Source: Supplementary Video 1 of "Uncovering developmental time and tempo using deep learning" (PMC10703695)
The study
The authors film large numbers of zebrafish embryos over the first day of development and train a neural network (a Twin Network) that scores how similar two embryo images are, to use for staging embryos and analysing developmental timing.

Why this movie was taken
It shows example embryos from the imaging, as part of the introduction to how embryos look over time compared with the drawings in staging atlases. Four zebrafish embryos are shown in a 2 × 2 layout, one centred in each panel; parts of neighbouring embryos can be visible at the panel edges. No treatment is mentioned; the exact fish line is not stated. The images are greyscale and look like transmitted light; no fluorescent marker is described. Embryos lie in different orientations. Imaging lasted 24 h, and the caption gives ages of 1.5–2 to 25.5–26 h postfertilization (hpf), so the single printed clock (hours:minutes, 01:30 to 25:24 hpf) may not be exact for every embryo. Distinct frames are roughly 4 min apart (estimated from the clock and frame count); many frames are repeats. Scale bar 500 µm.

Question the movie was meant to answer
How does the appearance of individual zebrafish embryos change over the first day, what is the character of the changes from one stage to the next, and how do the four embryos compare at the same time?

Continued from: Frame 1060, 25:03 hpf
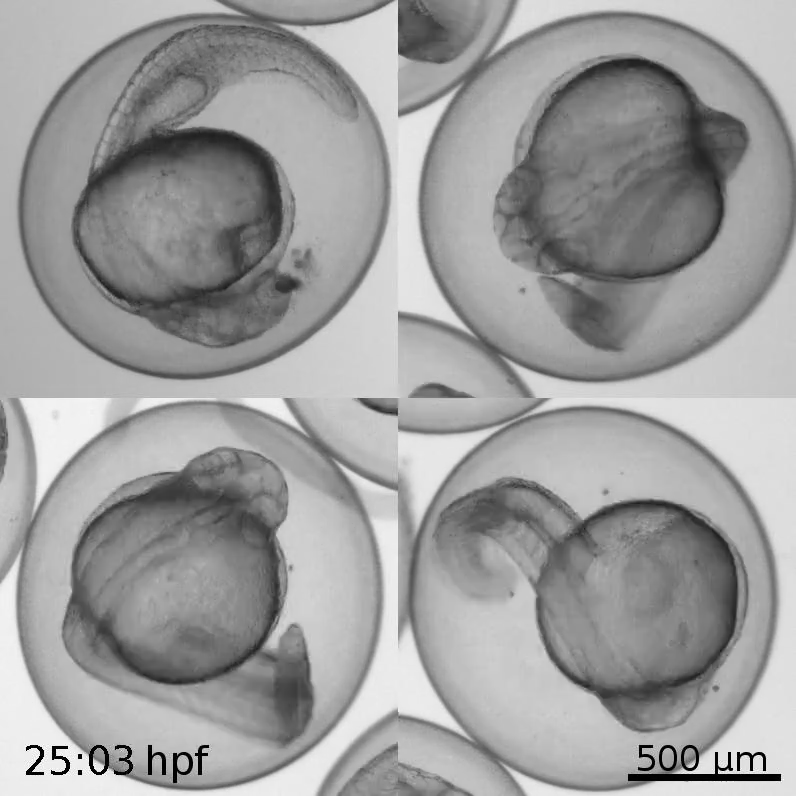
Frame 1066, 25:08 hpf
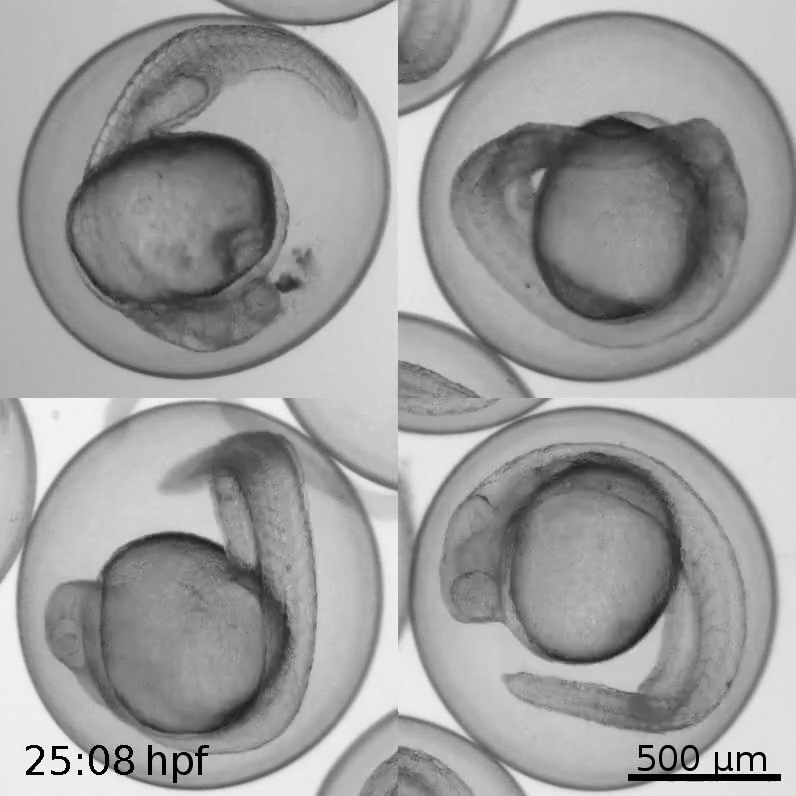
The second, third and fourth embryos keep turning themselves, and the fourth strengthens the idea that its folded tail is partly a resting shape. At 25:05 and 25:08 its trunk follows the inside of the chorion and its tail doubles back beneath the yolk in much the same curve, although the whole body has turned and rolled to show both eyes. A brief coil between images probably turned it, after which the long tail settled back against the chorion; a sustained bend cannot be excluded.

The third rolls from a dorsal view to a side view that exposes its yolk extension, with the tail end folding out of focus. Neighbours at the panel edges also change pose, so such activity is common at this age.

The first embryo shifts only its yolk and head slightly by 25:08, while its tail stays put. After the strong bends of a few minutes ago this is more likely a rest between contractions than weak muscle, although a brief contraction could fall between images. Stage shows no clear change.

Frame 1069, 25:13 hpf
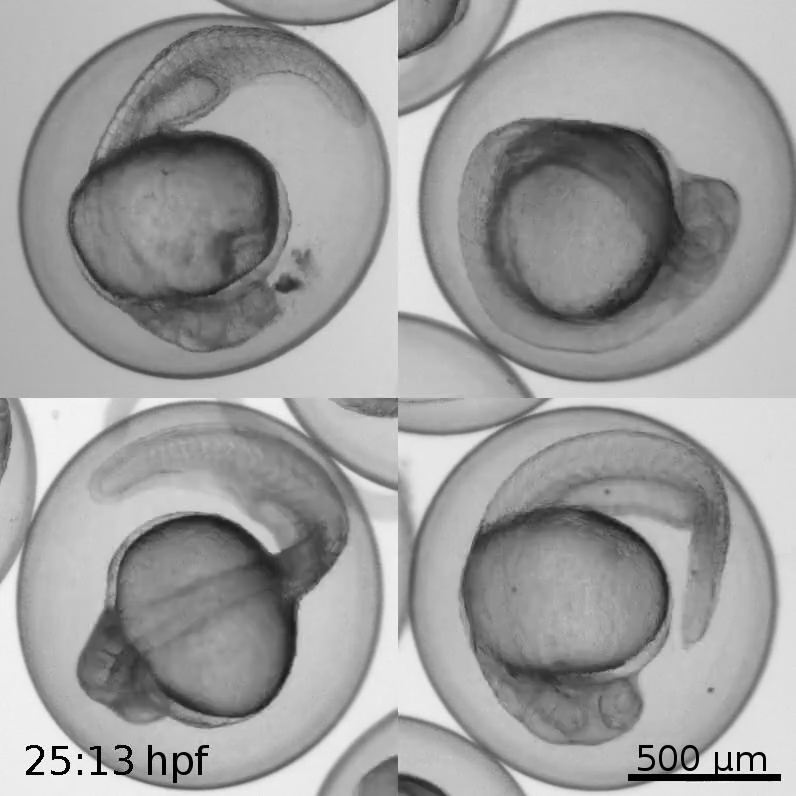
The first embryo's muscle again bends and rolls its body strongly. At 25:11 its tail is foreshortened and out of focus, its yolk looks rounder and its head has turned, yet by 25:13 the embryo is back close to where it was at 25:08. It probably contracts and then settles into a preferred resting pose, perhaps set by its misshapen yolk and head, while the loose material beside the head stays put.

The other three settle into a new pose each time. The fourth reverses its head direction by 25:11 and turns again by 25:13, but its tail remains folded near the end of the yolk extension throughout, strengthening the resting-shape idea. The third keeps its fold at 25:11, then rolls by 25:13 so that its trunk crosses behind the yolk and its tail lies extended along the chorion, so that fold is reversible. Stage and pigment show no clear change.

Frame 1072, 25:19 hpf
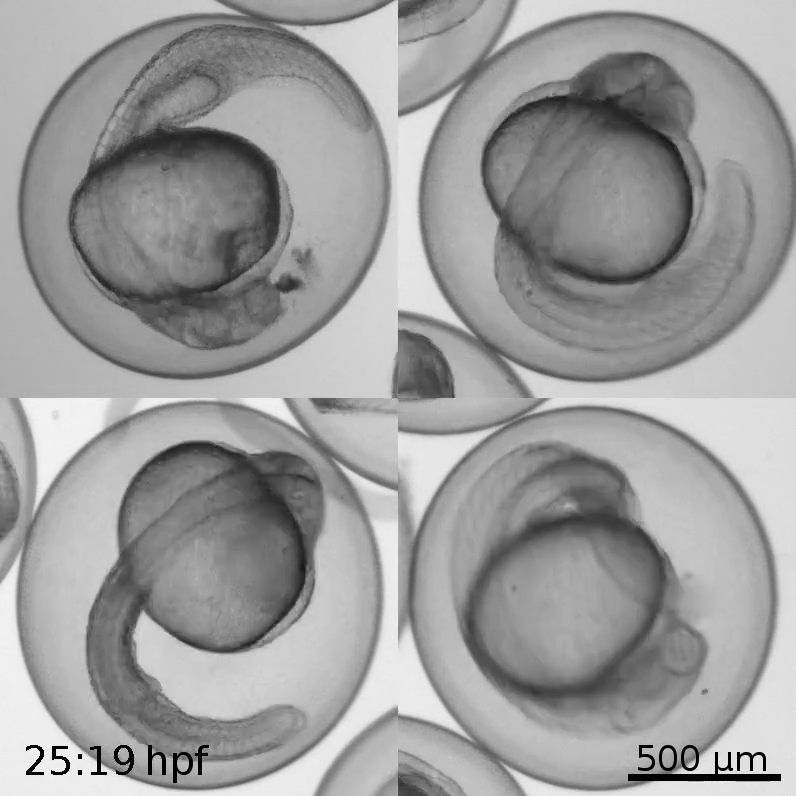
The second, third and fourth embryos turn again by both 25:16 and 25:19, probably because brief coils between images leave each one settled in a new place. In the fourth, the tail is sharply folded at 25:13, curves smoothly by 25:16 with its tip out of focus, then doubles up again beside the yolk by 25:19. Its fold is therefore reversible like the third's, so I overstated it as a persistent resting shape; chorion confinement probably favours a bend that muscle can undo. The third is bent at 25:16 but gently curved by 25:19. The second's hooked tail end at 25:16 is extended along the chorion by 25:19.

The first embryo barely shifts, so its muscle may be quiet between the stronger bends seen earlier, although a brief contraction could be missed.

The third's side view at 25:16 shows the lens centred in an optic cup without obvious pigment. The study's other untreated wild-type embryos also lack visible eye pigment at 25:26, so this does not by itself mark these embryos as late. Stage is otherwise unchanged.

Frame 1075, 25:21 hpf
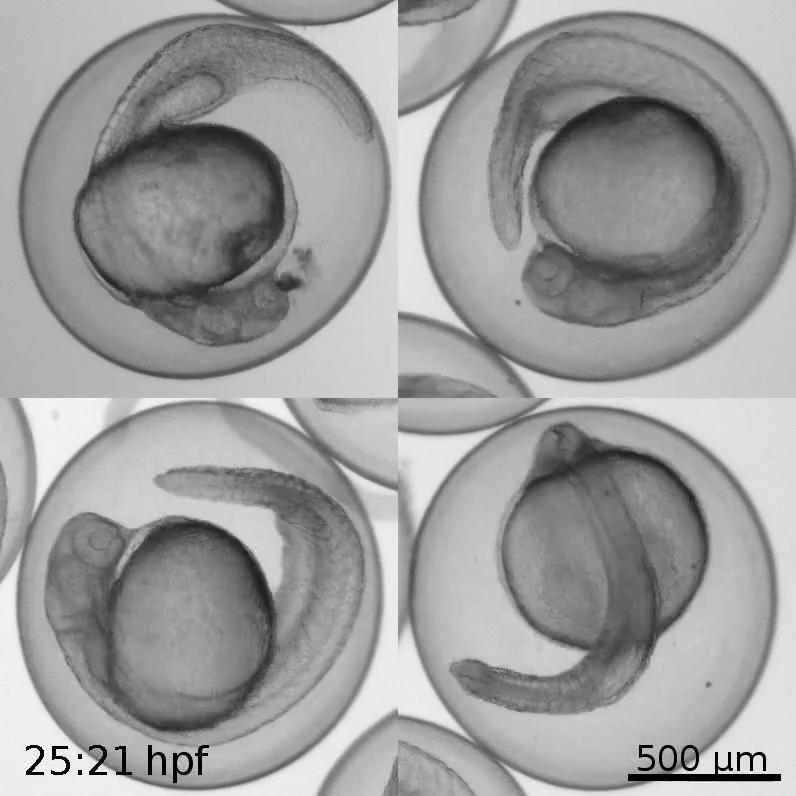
The second, third and fourth embryos have turned again within about two minutes, each rolling about its long axis as well as swinging around inside the chorion, as expected if brief trunk contractions push the body against the chorion wall. The second and third go from views along the back to side views with eye and lens exposed, while the fourth rolls the other way, bringing its trunk across the yolk.

The second and third now both bend the tail sharply near the end of the yolk extension. This may be a natural hinge, where the slender, muscular tail leaves the thicker, yolk-filled trunk, but an active bend cannot be excluded.

The first embryo shifts its head and yolk only slightly. The rounded outlines seen in its head for the past two hours are especially clear in this view, probably an eye with its lens, so the tissue damage has probably left part of the head patterned. The third's eye still lacks obvious pigment, so stage is unchanged.

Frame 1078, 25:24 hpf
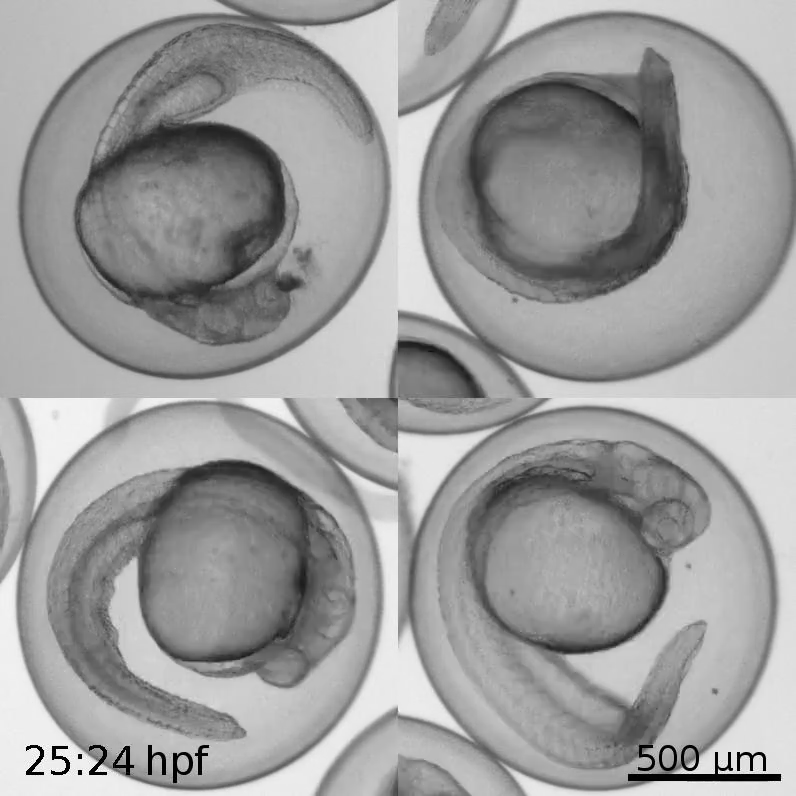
The second, third and fourth embryos have turned again within about three minutes, so spontaneous coiling probably continues to the end of the recording. The third reverses its head-tail direction and rolls, showing both eyes. Its sharply bent tail opens into a smooth curve, so the bend is not fixed. The fourth rolls from a view along its back to a side view, and its tail now doubles back sharply, apparently near the end of the yolk extension. That fits the flexible hinge I proposed, although confinement by the chorion or an active contraction could also fold it there. The second turns its eye out of view.

The first embryo holds its pose, and the rounded outlines persist in its head, supporting an eye and some preserved head tissue despite the damage.

The fourth's lens is distinct within an optic cup that still lacks obvious pigment. Stage shows no clear change: motor activity makes these embryos look different within minutes, whereas growth and tissue shaping changed them over hours.

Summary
Each zebrafish embryo builds its body from maternal stores on top of one yolk cell. From 01:30 to about 04:00, blastomeres divide with little growth until single cells cannot be resolved. The yolk domes at about 05:00–06:00 and the blastoderm spreads over it. Its margin thickens from 06:00, probably as a germ ring, and closes around the yolk: directly visible in the first embryo by 10:17, and probably complete by about 11:20 in all. Head and tail rudiments then face each other across the yolk by 13:29. Somite blocks appear at about 12:40–14:20 and are distinct by 15:00, optic vesicles begin shaping eyes, and the tail lifts away while the yolk extension forms at about 18:30–19:00. In zebrafish generally, convergence and extension, a segmentation clock and posterior progenitors drive this elongation.

From about 21:00–21:30, three embryos change pose at nearly every image, probably through spinal cord-driven coiling, although the course of single contractions is not resolved. The first develops opaque head and yolk tissue from about 17:00, yet its tail keeps elongating, and from about 21:16 its trunk repeatedly bends and springs back without full turns. By 25:24 lenses sit within optic cups that lack obvious pigment.

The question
The movie answers this partly. Appearance changes mostly gradually: cells become finer, the blastoderm spreads, and the axis deepens, segments and lengthens without sharp stage boundaries, as the 01:30, 13:29 and 24:17 frames show. After coiling begins, pose can change within minutes while stage barely does, as 25:08 and 25:24 show.

The siblings stay close in stage. The second may have lagged by up to an hour at 13:29, but by half an hour or less at 19:00. The first differs mainly through damage and limited turning. Four embryos in different orientations, with an approximate clock, cannot measure tempo precisely or show how much untreated siblings normally vary. Spontaneous failure does occur: in another untreated batch from this study (Supplementary Video 4), one of 16 wild-type embryos dissociates.

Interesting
First, the first embryo's tail and somites keep pace, and its trunk muscle contracts, despite head and yolk damage, so trunk timing may be largely independent of the head. Rough tissue beside its head rudiment from about 12:00 may mark an earlier origin. The damage is fairly certain, its cause and start are not. Cell-death dyes and local laser ablation, with somite counts, would test this.

Second, tails often fold near the end of the yolk extension, then straighten (the fourth at 25:08 and 25:24). This may be a mechanical hinge, chorion confinement or active bending; I am moderately sure of the site but unsure of the cause. Fast imaging with and without the chorion, and with muscle paralysed, would separate these.

Third, these embryos run somewhat behind the standard timetable, but little behind the study's other untreated embryos. Tail-bud swellings are already present at 10:26 in the batch of Supplementary Video 4; the fourth embryo here has one at 10:28, the third by 10:49 and the second by 11:21. Those embryos also lack visible eye pigment at 25:26, so pigment is no evidence of a delay here. Clock offset, temperature or normal spread could explain the difference; known fertilization times, logged temperature and staging of many siblings would separate them.

